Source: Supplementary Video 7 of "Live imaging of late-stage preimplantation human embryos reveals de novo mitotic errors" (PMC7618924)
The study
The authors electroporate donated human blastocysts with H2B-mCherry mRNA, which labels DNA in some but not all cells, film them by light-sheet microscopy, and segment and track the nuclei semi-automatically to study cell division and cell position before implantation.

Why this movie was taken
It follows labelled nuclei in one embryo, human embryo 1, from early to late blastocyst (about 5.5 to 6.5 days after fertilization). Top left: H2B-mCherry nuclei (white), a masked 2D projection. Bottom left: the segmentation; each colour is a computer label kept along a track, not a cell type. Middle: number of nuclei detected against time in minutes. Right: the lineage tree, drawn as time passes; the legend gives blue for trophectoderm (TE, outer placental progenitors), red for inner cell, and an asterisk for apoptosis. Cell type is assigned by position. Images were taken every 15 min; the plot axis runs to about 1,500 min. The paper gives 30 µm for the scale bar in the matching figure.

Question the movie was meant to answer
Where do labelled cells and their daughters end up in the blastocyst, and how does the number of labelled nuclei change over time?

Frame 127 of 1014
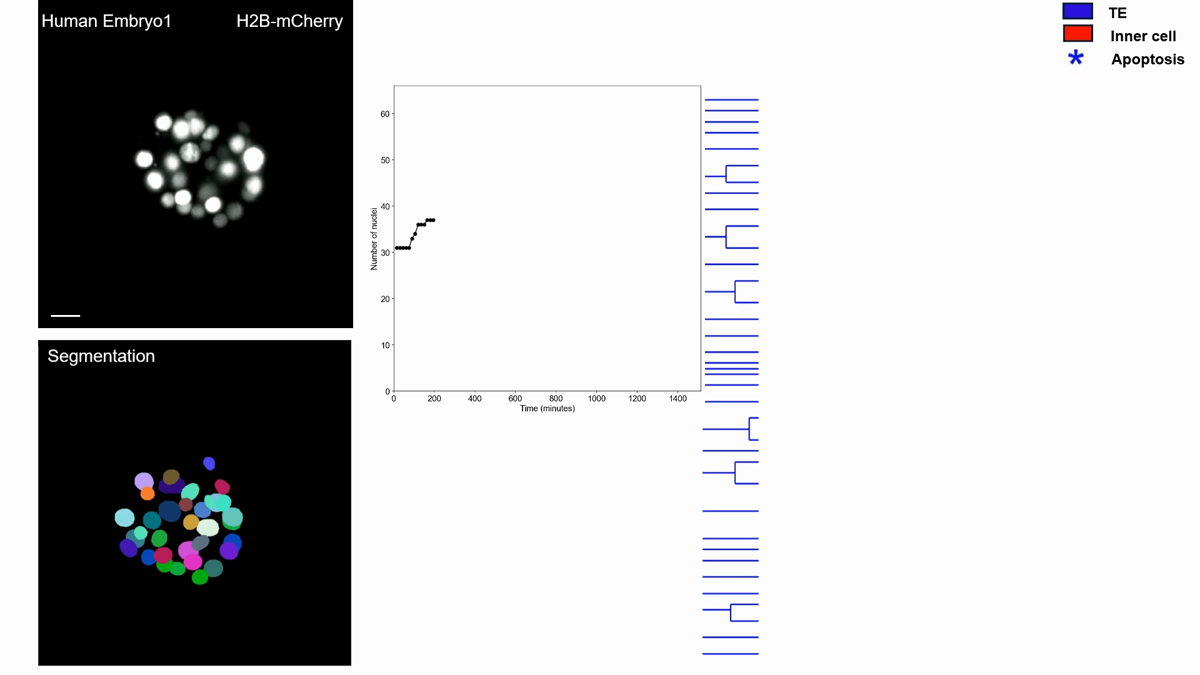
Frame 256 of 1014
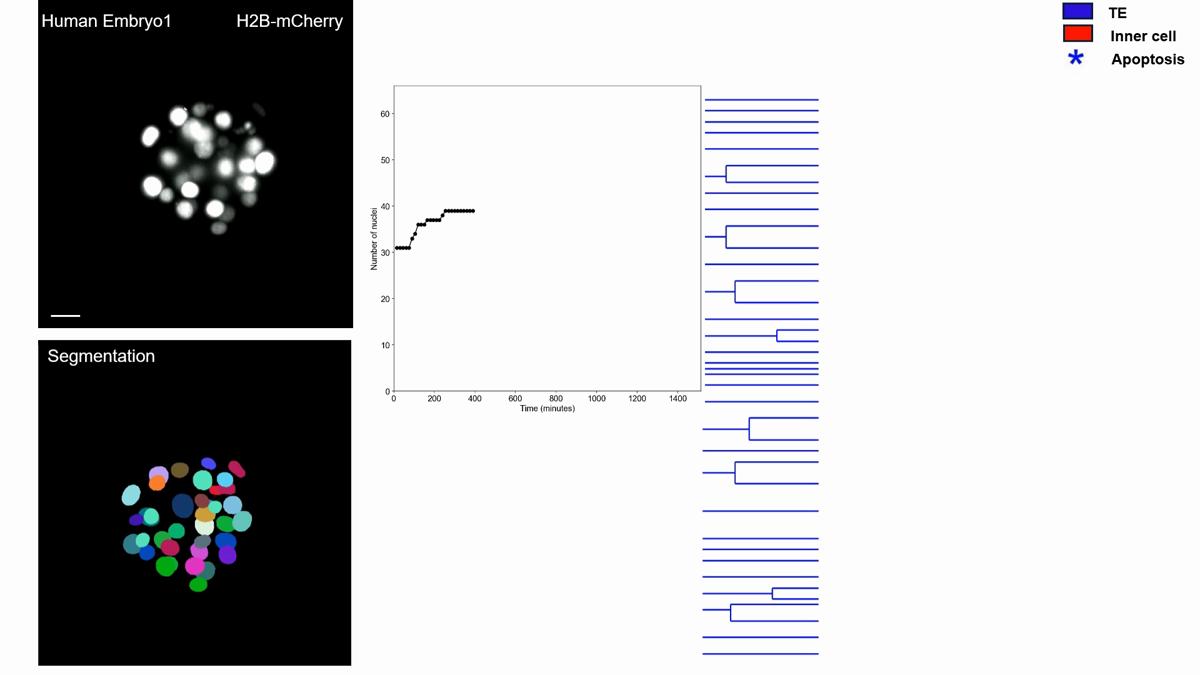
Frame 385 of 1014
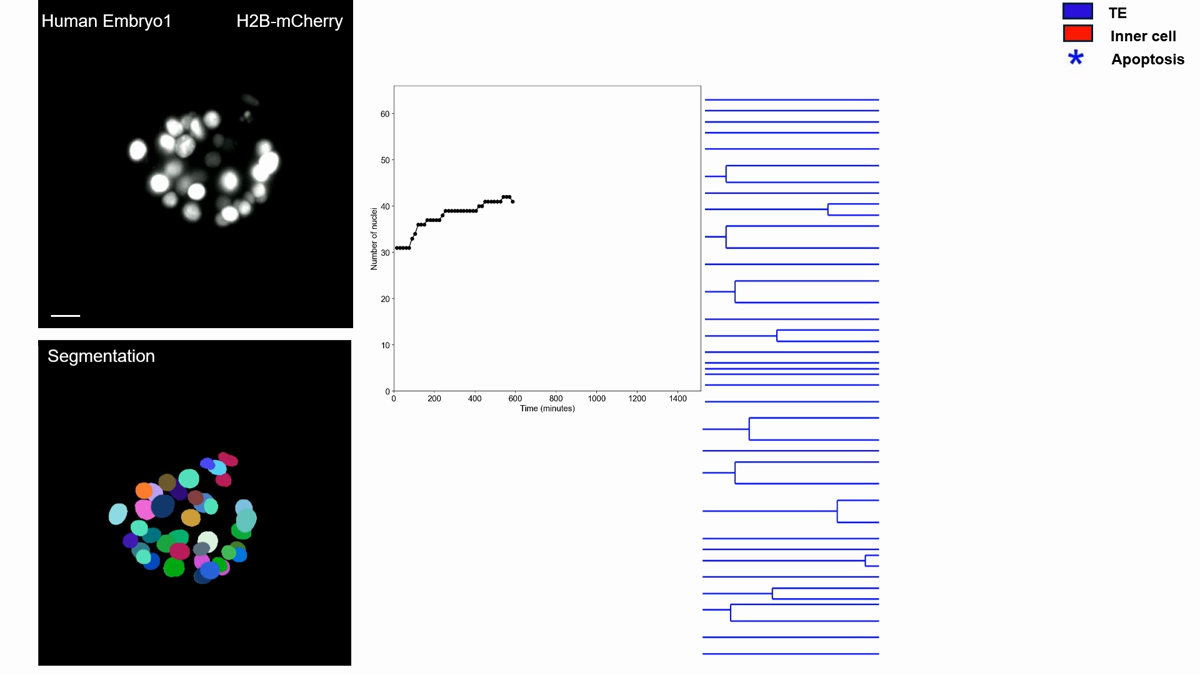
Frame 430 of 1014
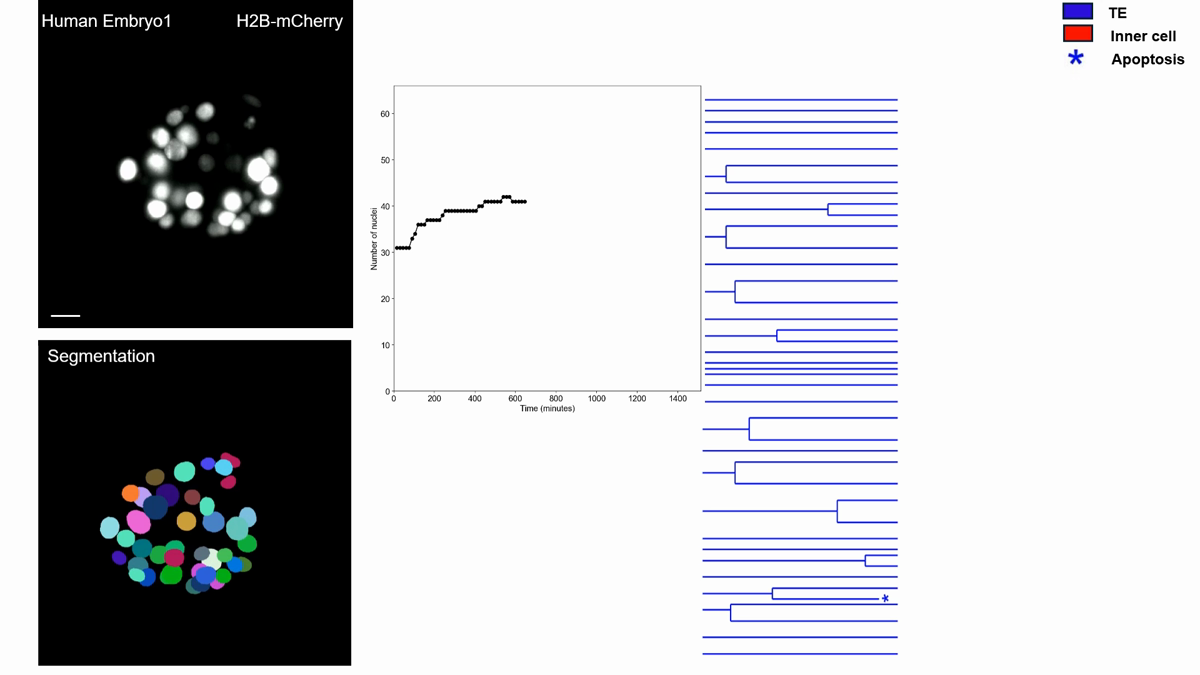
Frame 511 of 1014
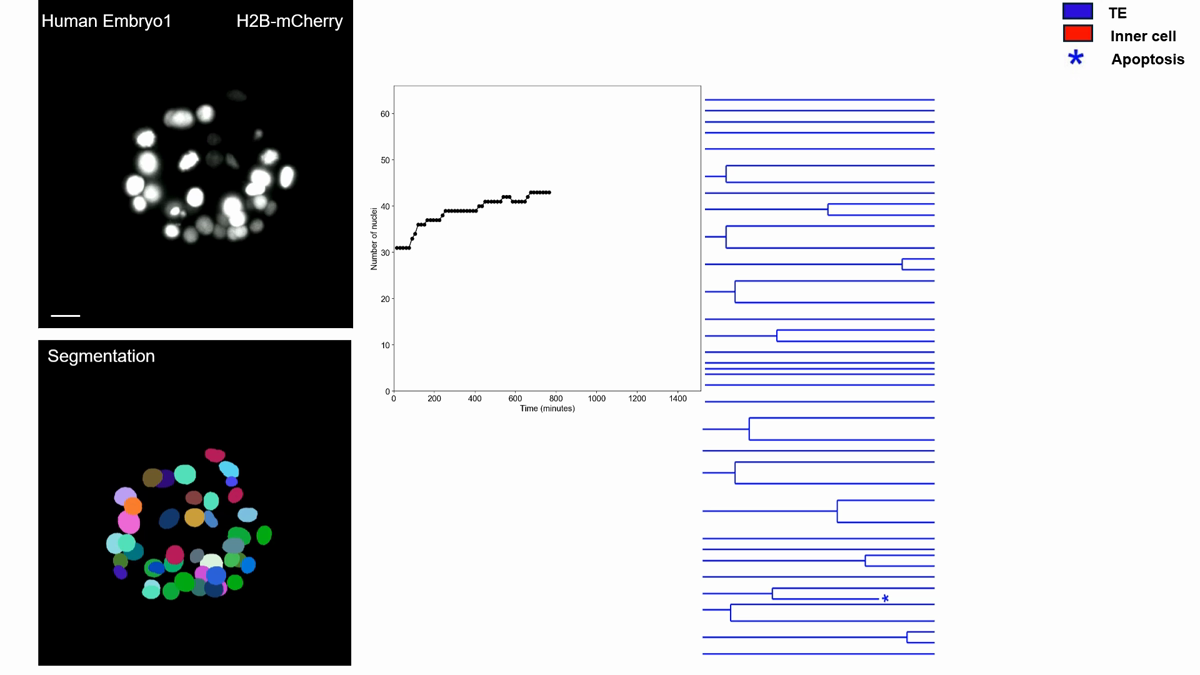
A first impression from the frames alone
One division yields two abnormal products: one dies, the other is a cluster of small bodies that draws together into a lobed nucleus and persists. Seen: neither product forms a normal round nucleus. A compact body fades and is marked apoptotic near 590 min. Its sister is a group of small bodies for over two hours that then gathers into one small lobed nucleus; its branch lasts to the end without dividing. Established: missegregation and micronuclei are common in human preimplantation embryos. Inference: a shared mitotic fault gave opposite outcomes in sisters, and the survivor may be an arrested aneuploid outer cell. Gathering of micronuclei into one lobed nucleus during interphase would be worth documenting, but overlap in projection could imitate it. The compact body was already beside the mother before the split, so it may not be her daughter.

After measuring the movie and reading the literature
Nuclear fragments bunch together, then separate again
In one human blastocyst, a single group of small DNA-containing bodies that the authors track as a living outer cell bunches into one lobed blob at about 9.5 hours, but is seen as separate bodies again from about 18 hours, so the movie does not show a broken nucleus rebuilding itself.

Early human embryos contain dividing cells, failed divisions and the remains of dead cells, and all can glow with H2B-mCherry. The question is whether one division in embryo 1 gave a daughter that died and a daughter that rebuilt its nucleus. The tests that would settle this (3D tracking, H2B per product, a membrane or death marker) cannot be run on a masked 2D projection, so cause is untested. The count is one cluster in one embryo.

The bodies are real. At about 240 min a group of three to five appears, where the tree splits. One branch ends with an apoptosis mark near 575 min; the other runs undivided to the end. By label turnover the cluster is the crimson product and the dying one is red; matching labels to branches is inference.

The bunching is real in projection: two to four peaks and solidity 0.60-0.87 at 420-525 min, then one peak and solidity above 0.9 at 570-645 min. But two peaks return at 660-675 min, and the same label shows two or three bodies at 1065-1275 min and a chain of at least three at 1380-1440 min. So a lasting fusion is not shown. Two things weaken this: the automatic count is one at 930-975 and 1230-1275 min, and the later high counts touch normal nuclei. The late link also crosses brighter nuclei.

The sister claim is weak. A compact body is visible at 195-210 min, before the split and about 50 then 22 px from the mother label, which jumps 21 px in one step. It fades by about 300 min; its label then lies on small bodies beside the cluster. 'One dies, one persists' may be one set of fragments under two names. I saw no anaphase.

Remnants of a dying or failed cell is my preferred reading (about 55%), but the cluster's signal did not fall steadily between 435 and 645 min, it persisted about 20 h, and an expert kept it as a live track. A surviving micronucleated cell is therefore a serious rival (about 30%). Small size is weak evidence, as 7 of 19 control components were nearly as small.

No equivalent was found in 0 of 2 comparable movies, which were only sampled. The paper says most micronuclei stay separate in interphase, which fits. Its figures could not be opened, so a figure could still show this cell.

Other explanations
1. Failed mitosis giving a surviving, non-dividing TE cell with several micronuclei that bunch at times but stay separate (about 30%). For: elongated body at t=225 then a ring of bodies; signal not lost from 435 to 645 min; branch persists. Against: no clear metaphase or anaphase in the 15-min frames; mother hidden beside a brighter nucleus. Decisive test (membrane or viability marker) cannot be run.
2. True gathering of micronuclei into one nucleus in interphase (about 7%). For: 2-4 maxima to 1 and solidity to over 0.9; single again by automatic count at 930-975 and 1230-1275. Against: 2 maxima at 660-675; separate bodies by eye from 1065 and a chain at 1380-1440.
3. Lobed blob and late fragments are different objects joined by a tracking swap (about 8%). For: the track crosses brighter nuclei. Against: same label, similar size and brightness at 900-975 and 1230-1275. It would remove the re-separation evidence, but the bunching alone would still not prove fusion.
4. Noise or masking artefact: excluded; the bodies recur over dozens of time points.

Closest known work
Nearest and only paper opened: PMC7618924 (source). Same embryo and label; reports that most micronuclei (9 in 8 human embryos) stay separate, with some reincorporation, and that cells with errors persist. Left as new: only one track in one embryo, a group of several bodies without a normal main nucleus, that bunches and later appears separate while drawn as TE.
Not opened, abstract openings seen in searches only: PMC7539487 and PMC8356461 (human embryos expel abnormal cells as debris or fragments; no H2B tracking); PMC11627504 (aneuploidy and p53-linked apoptosis in human blastocysts; no tracking); PMC9643329 and PMC11199590 (error-prone first mitosis, multinucleation; zygote stage); PMC6972754 (mouse H2B-mCherry, segregation errors and micronuclei).
Four short searches found no paper on interphase gathering of micronuclei into one nucleus in blastocysts; this is a thin search.

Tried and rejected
Assigning the cluster to the cyan label above it: rejected, because from about t=435 the cluster follows crimson while cyan lies over displayed black; at t=225, however, the upper body does fall under cyan, so early assignment is less certain. Assigning the asterisk to the near-simultaneous division on row 335: rejected, it ends near 830 min. Fixed-threshold body counts: unreliable beside bright nuclei. Comparing H2B of mother and products: not possible in these panels. Finding embryo 1 unmasked in Video 6: could not be matched.

